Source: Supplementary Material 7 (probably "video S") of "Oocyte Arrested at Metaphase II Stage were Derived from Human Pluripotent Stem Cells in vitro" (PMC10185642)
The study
The authors culture human pluripotent stem cells (iPSC line TAC153 and embryonic stem cell line H9, both female) as adherent layers and try to steer them towards germ cells and oocyte-like cells in three steps: a primordial germ cell medium with cytokines and bovine follicular fluid (days 0-10), a follicle-like cell medium with follicular fluid (days 11-15), then an oocyte maturation medium with gonadotropins.

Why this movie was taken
The text cites it with the part on what the authors call induced follicle-like structures, probably around days 10-20. The view is greyscale transmitted light, one panel, with no fluorescent marker visible. Scale bar 20 µm. No clock is printed; the cell line, exact day, frame interval, and whether the stage or focus was moved during filming are not stated. The "ApowerEdit" mark is from editing software.

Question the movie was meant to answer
What do the structures in these cultures look like, and how do they sit in the dish?

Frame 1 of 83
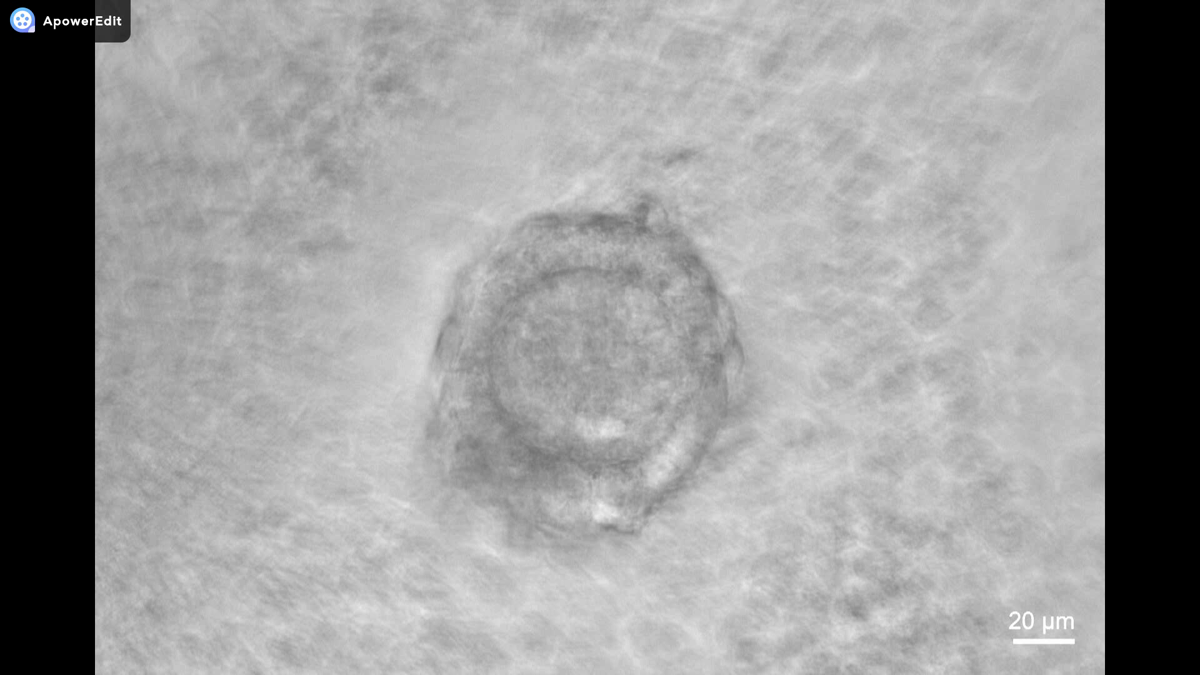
Human pluripotent stem cells are being pushed toward the two partners of an ovarian follicle: a germ cell, and the somatic granulosa cells that surround it. In the ovary, granulosa cells feed the oocyte through gap junctions and hold it in meiotic arrest, while oocyte factors such as GDF9 and BMP15 drive granulosa growth, and a glycoprotein coat, the zona pellucida, forms between them. The cytokines and follicular fluid are meant to coax both lineages from one adherent culture; the movie asks whether the resulting structures are built like follicles and how they sit in the dish.

Here the culture has formed a compact, two-part body about 100-110 µm across: a rounded, finely granular core of roughly 60-65 µm inside a rind some 15-25 µm thick. Those sizes would suit a small growing follicle; isolated human follicles of 76-200 µm are classed as secondary (PMC10776356), and follicle-like bodies made from human embryonic stem cells by another route measured 50-100 µm (PMC5472783). The body is in focus while the surrounding cells are blurred, so the two lie at different depths: the body may stand above the layer or be embedded in a thicker part of the culture.

Its identity remains open. I cannot resolve a germinal vesicle, a clear zona or individual granulosa cells, and unlabelled contrast shows neither germ-cell nor granulosa markers. A small epithelial cyst, with a lumen or debris at its centre, or a compact cell aggregate could look similar.

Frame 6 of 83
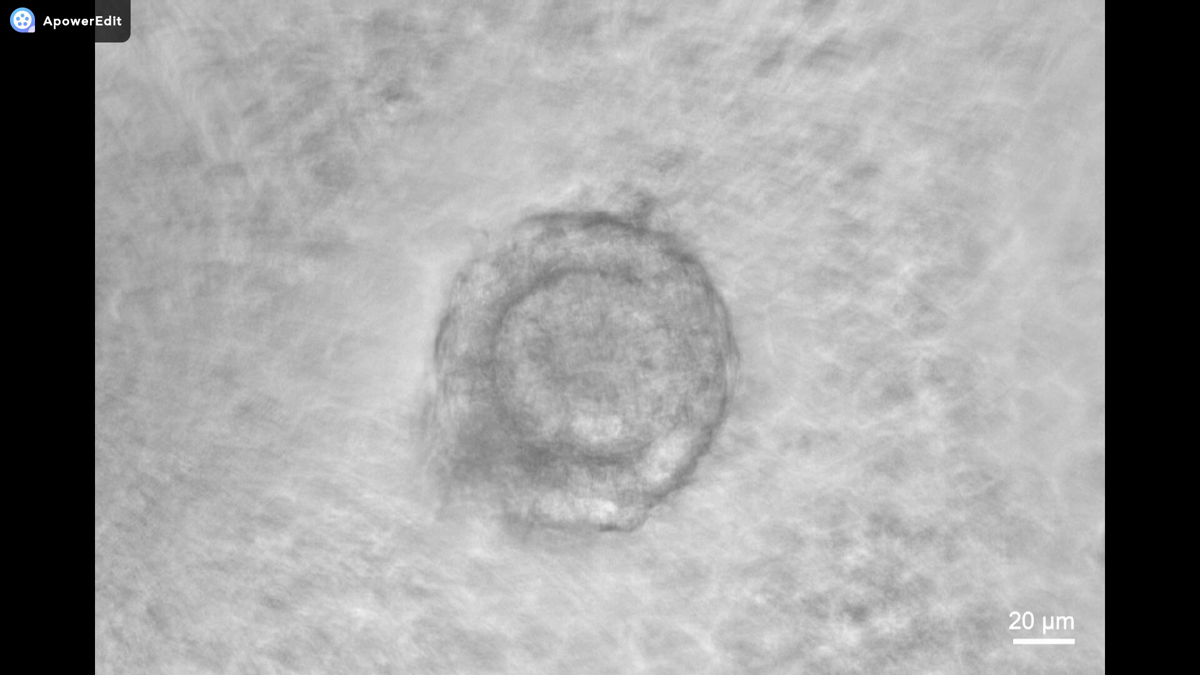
The two-part body keeps its organisation, and nothing here shows cells moving, dividing or contracting. It is unchanged at first, then its texture and that of the surrounding layer change abruptly together while both stay in place, which is best read as a refocus to another depth.

The new depth is informative about architecture. The core's border persists and is more distinct along much of its edge, and the outer margin is a smoother, more continuous curve. That suggests the core has a side wall running through some depth rather than being a surface ring, but the core keeps nearly the same size, about 63 µm, so this level says nothing about whether it closes above and below. The rind is uneven, narrowing to under about 10 µm on one flank, so my earlier 15-25 µm does not hold all round. Granulosa layers can be asymmetric, but so can a cyst wall.

A faint darker patch now shows within the core. It has no clear nuclear envelope or nucleolus, so overlying or underlying cells could explain it as well as a germinal vesicle could. The core may still be an oocyte-like cell, a cell mass or a lumen.

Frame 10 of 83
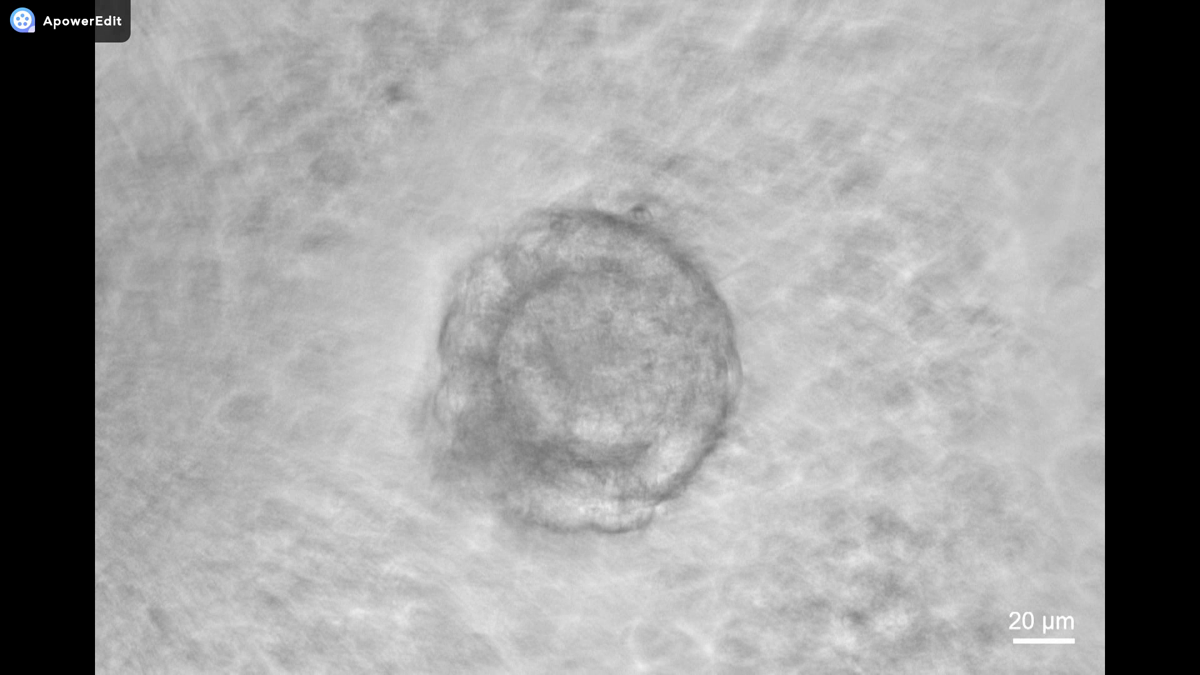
The body again holds still and then changes all at once, at the last step, together with the surrounding layer. That points to another focal step rather than growth or contraction, so this adds a further optical level through the same structure.

At this level the rind looks more cellular. Its outer edge is scalloped on the thicker flank and along the neighbouring margin, in shallow bulges roughly 10-15 µm wide, about what single rounded cells pushing outward would produce. On the opposite flank the core lies almost against the outer margin, so it sits eccentrically. A granulosa-like layer or an epithelial cyst wall could both be built this way.

Part of the core's border has softened, as a curved surface would on leaving focus, which fits an enclosed, rounded core. The darker patch is now more diffuse and differently shaped, which weakens the germinal vesicle reading, though the focal step is unknown. No zona has come into view.

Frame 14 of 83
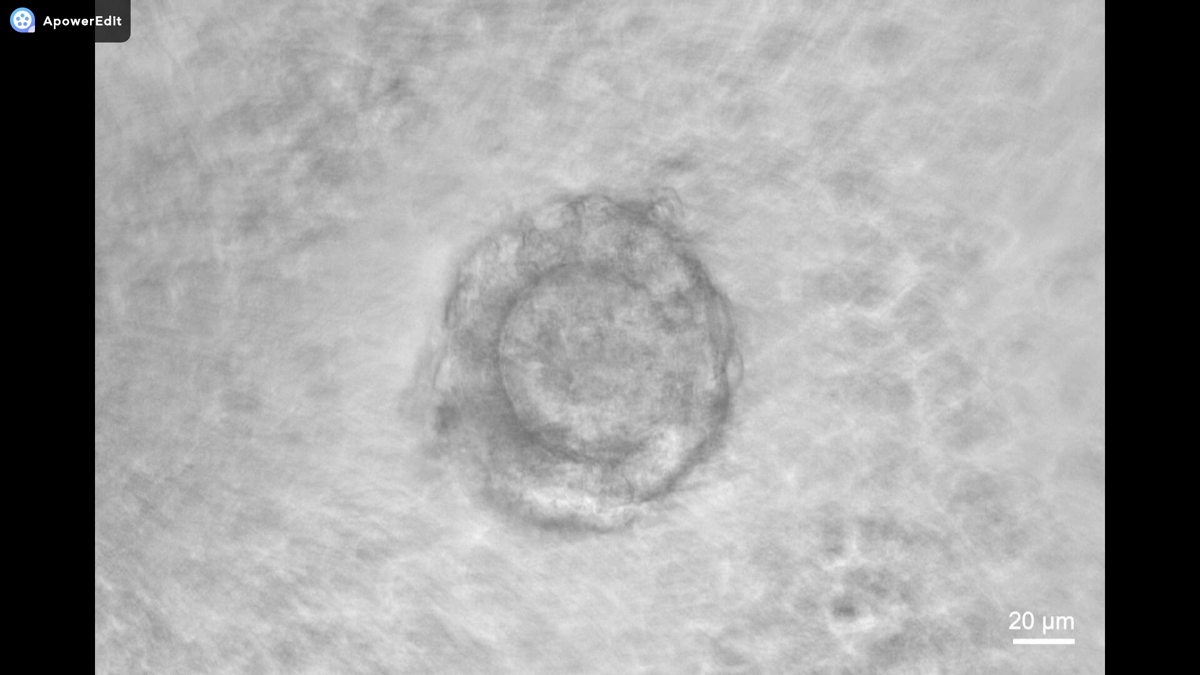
The body stays still until one abrupt step at the end, when its texture and that of the surrounding layer change together. This is most likely another focal level, so it adds to the architecture but shows no cell behaviour.

The core's border is now a sharp, nearly continuous arc along the thick-rind side and below, probably closer to the core's widest plane. A definite boundary separates core from rind, as an oocyte surface or the inner face of a cyst wall would.

The scallops on the lower margin have smoothed, while small rounded bulges, about 5-10 µm, appear along the upper margin and one on the thin flank. Bulges at different levels suggest rounded cells, or blebs from them, cover much of the surface.

The core's dark patch breaks into diffuse mottling, further weakening the germinal vesicle reading. Its edge is a thin line without a broad clear band, which argues against a thick zona, though a thin one could escape detection.

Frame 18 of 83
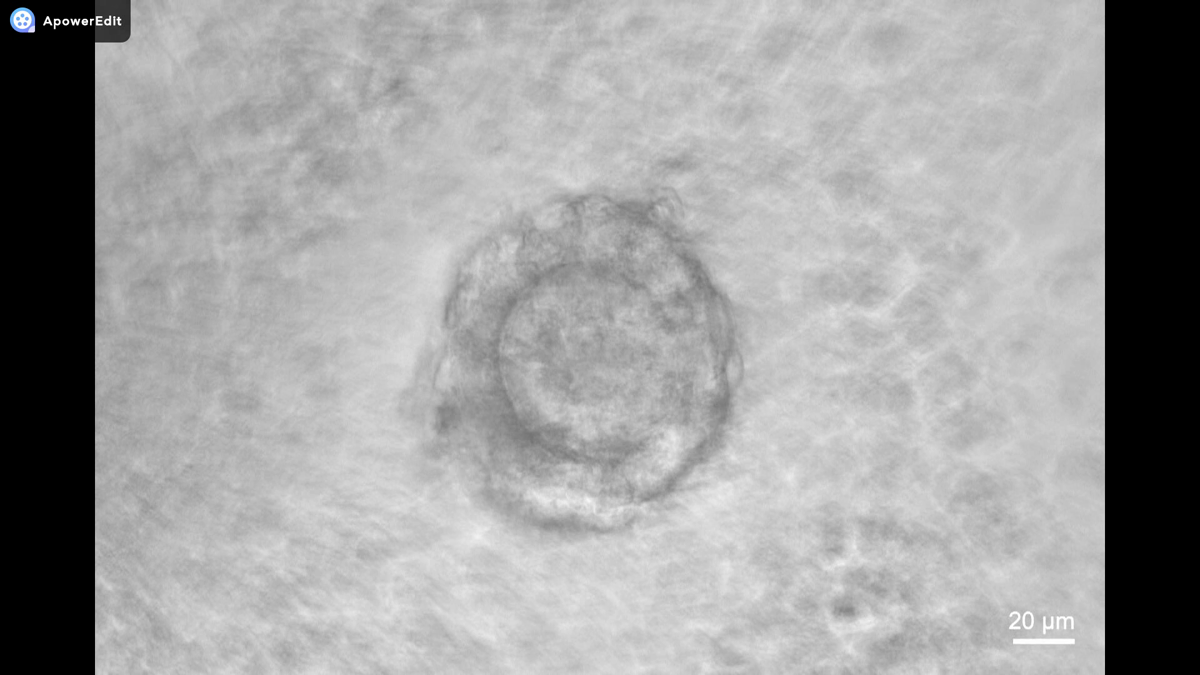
The body shows no visible change over this interval: the core's border, the small bulges on the upper margin and the surrounding layer all keep the same form and position. Because even fine texture repeats, this is probably one optical level held on screen, so the stillness cannot tell us whether the cells are quiescent, and the earlier holds should be read with the same caution.

The held level does bear on how the body sits in the dish. On the thick-rind flank, blurred material with a small dark patch extends a few micrometres beyond the sharp margin. It may be cells at another depth that join the rind to the layer, as a structure budding from an adherent culture might have, but loosely attached or dying cells would look similar. The core's identity stays open.

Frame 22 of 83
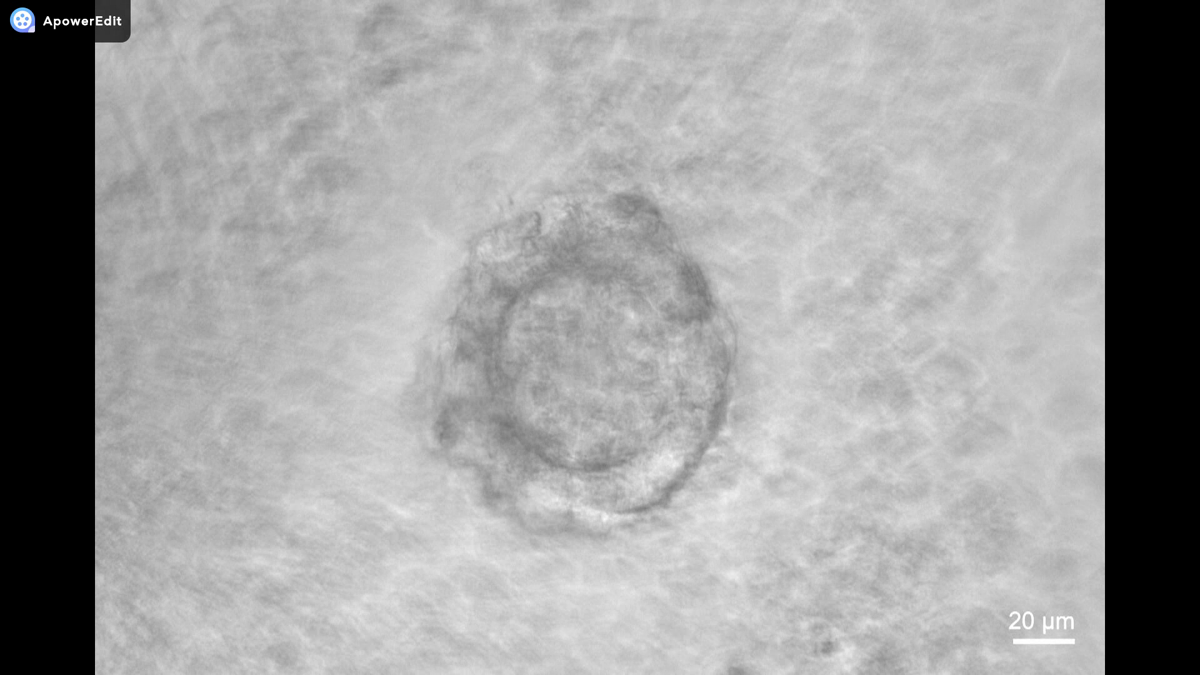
The rind now looks more clearly multicellular. Early in the interval, rounded compartments roughly 10-17 µm across come into view side by side along its upper part, a size that suits whole cells better than the small blebs I had allowed for. After a hold, a second abrupt change replaces them with denser lumps on the adjoining margin and brings back a scalloped lower edge like the one at frame 10. Both steps also alter the surrounding layer, so they are probably focal shifts rather than cells rounding up.

The dark patch on the thick-rind flank now lies in a lobe continuous with the margin, favouring attached cells over loose debris.

The core stays about 60-65 µm wide and still shows no internal cell borders. That leans slightly toward one large cell or a lumen over a cell mass, but overlying rind could hide borders, and no nucleus or zona is resolved.

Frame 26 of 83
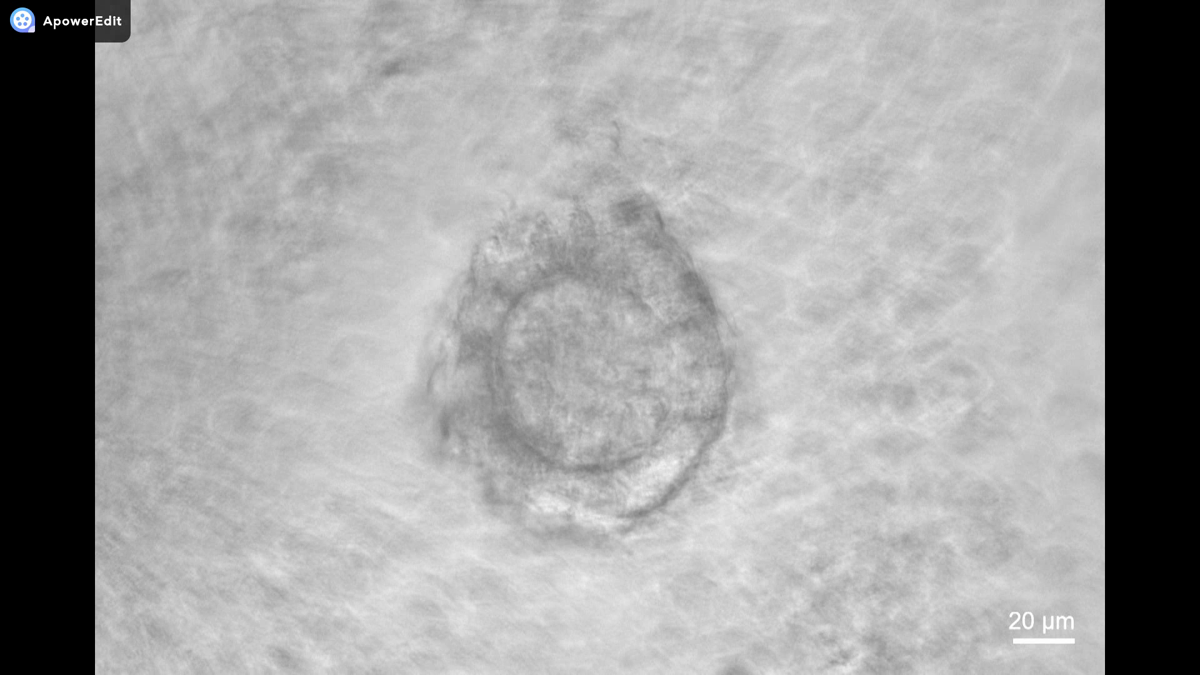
The body keeps its two-part form through most of the interval, then one abrupt step at the end changes it and the surrounding layer together, again best read as refocusing rather than cell movement.

This level suggests the rind is cellular even on its thin flank. Faint lines cross from the outer margin toward the core there, outlining compartments roughly 15-20 µm wide that could be single cells, although folds in a cyst wall could also draw such lines. The earlier reading that the core lies almost against that margin may therefore hold only at some depths. The core's opposite border stays sharp, its interior is finely granular, and still no nucleus or zona is resolved.

The body tapers toward its upper end, where the dense lump persists from the previous level. Wispy material now appears some 15-25 µm beyond it, possibly a cellular or matrix attachment to the adherent layer, but loose debris is equally possible.

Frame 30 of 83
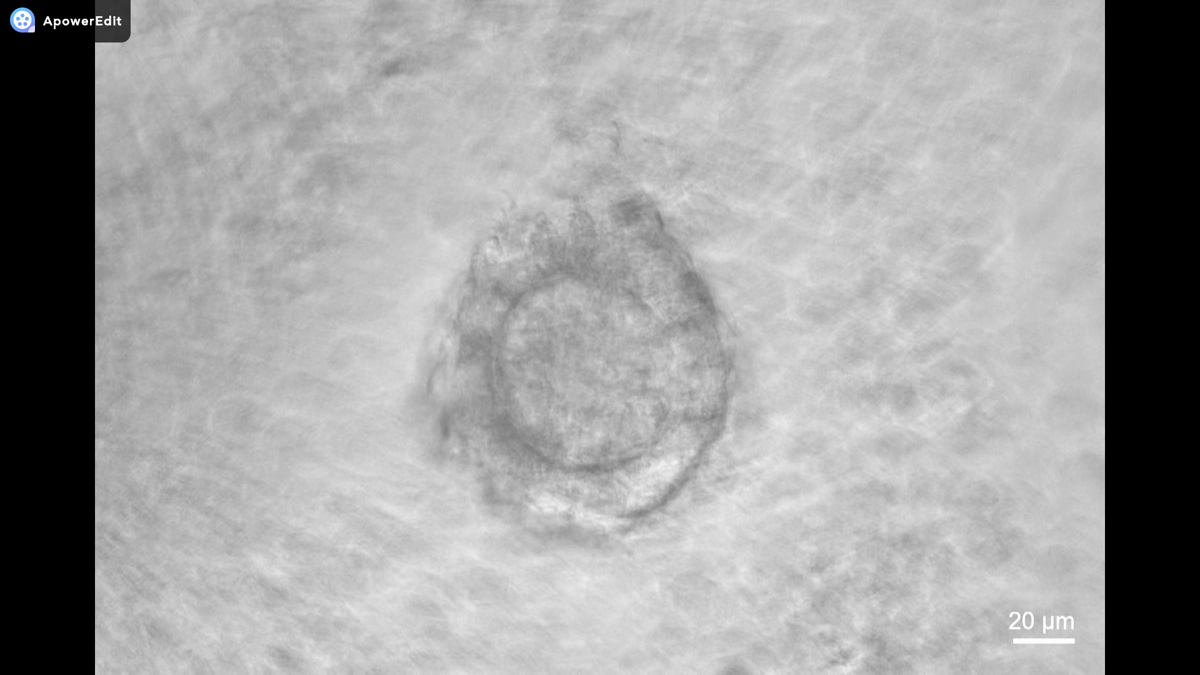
The body and the adherent layer around it show no visible change: the core's border, the compartments on the thin flank, the dense lump and the wispy material beyond the tapered end all stay in place. As this is probably one held focal level, it says nothing about whether the cells are quiescent, and the wisps staying put does not show that they are anchored.

The held level does show one more feature of the thick-rind flank. A pale oval compartment, roughly 7 by 15 µm, sits at its margin beside the blurred lobe. It could be a single flattened or bulging rind cell, but a fluid-filled gap between cells would look much the same. Farther out, faint rounded outlines of about 15-20 µm in the layer are probably out-of-focus cells, which fits a body standing at a different height from its surroundings. The core's identity stays open.

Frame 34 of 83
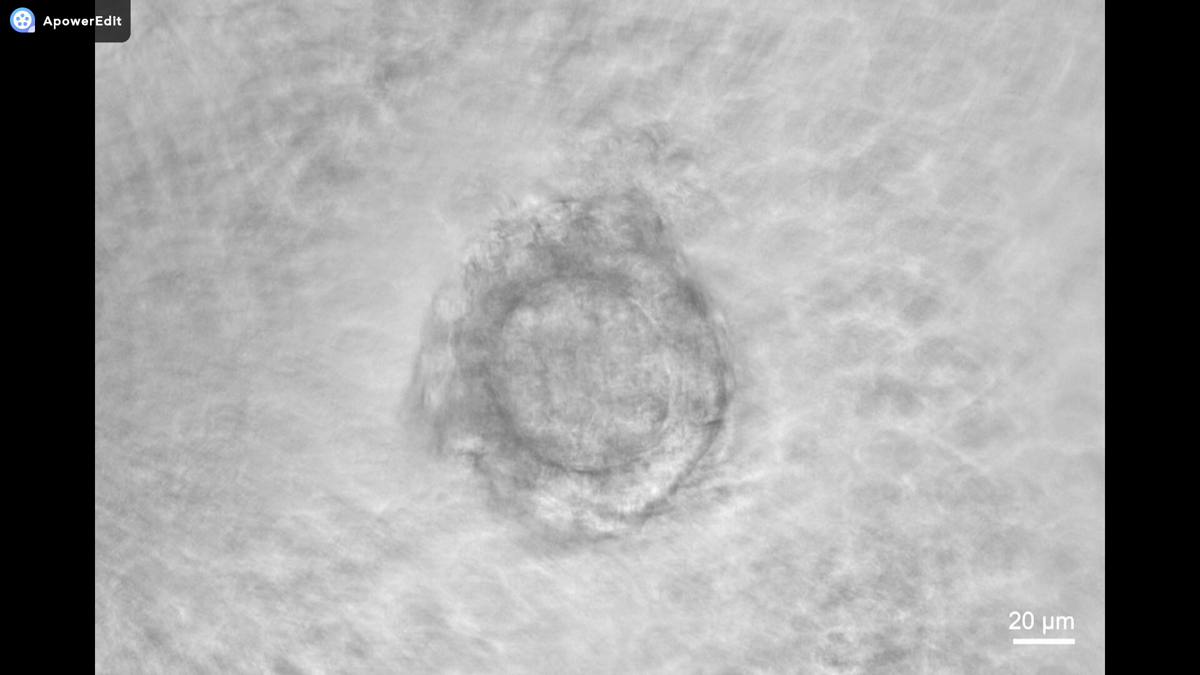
The body is most likely being viewed at another depth: body and layer change together in one step at the start, then hold, with no sign of cell behaviour.

At this level the core is bounded on its thin flank too, by a fine bright arc some 15-18 µm inside the outer margin. That supports a rind about one cell thick there, so the near-contact seen earlier is not true at every depth. The arc could be a thin matrix coat, an oocyte surface or a cyst's inner face, but defocus fringes can mimic it, so it is not evidence of a zona.

The lobe on the thick-rind flank now contains pale rounded compartments, one about 10 µm wide, more consistent with cells or vacuoles than loose debris. Fine streaks leave the lower thin flank, and the wispy material nearly meets the tapered end. These may be stretched cells or matrix joining the body to its surroundings, but the surrounding cells are no sharper than before, so nothing places this level at the base of the culture, and overlap in projection remains possible.

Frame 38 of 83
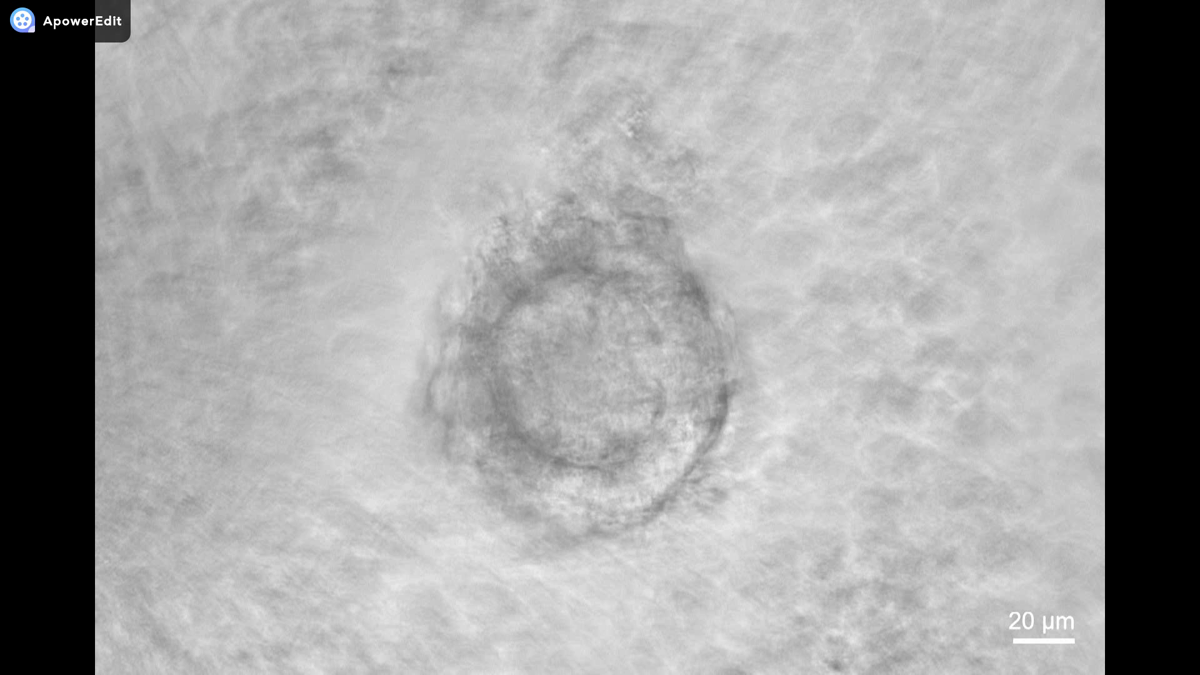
The culture shows no cell movement here. Body and layer change together in a single early step and then hold, most likely another focal level.

At this depth the thick-rind flank looks more clearly cellular. A pale oval compartment about 9 by 15 µm, with a distinct outline, sits in the lobe below another rounded one, as bulging rind cells would, though large vacuoles or blebs remain possible.

The fine bright arc on the core's thin flank has mostly given way to a short dark curve, while the lower border stays sharp. A contrast change like this is expected from a curved interface leaving focus, and further weakens the arc as evidence for a zona. A small dark spot in the core is too isolated to call a nucleolus.

The wispy material is now a granular patch extending about 30 µm beyond the tapered end, with bright specks. It could be a cellular bridge to the layer or shed, dying cells; its continuity with the rind is not resolved.

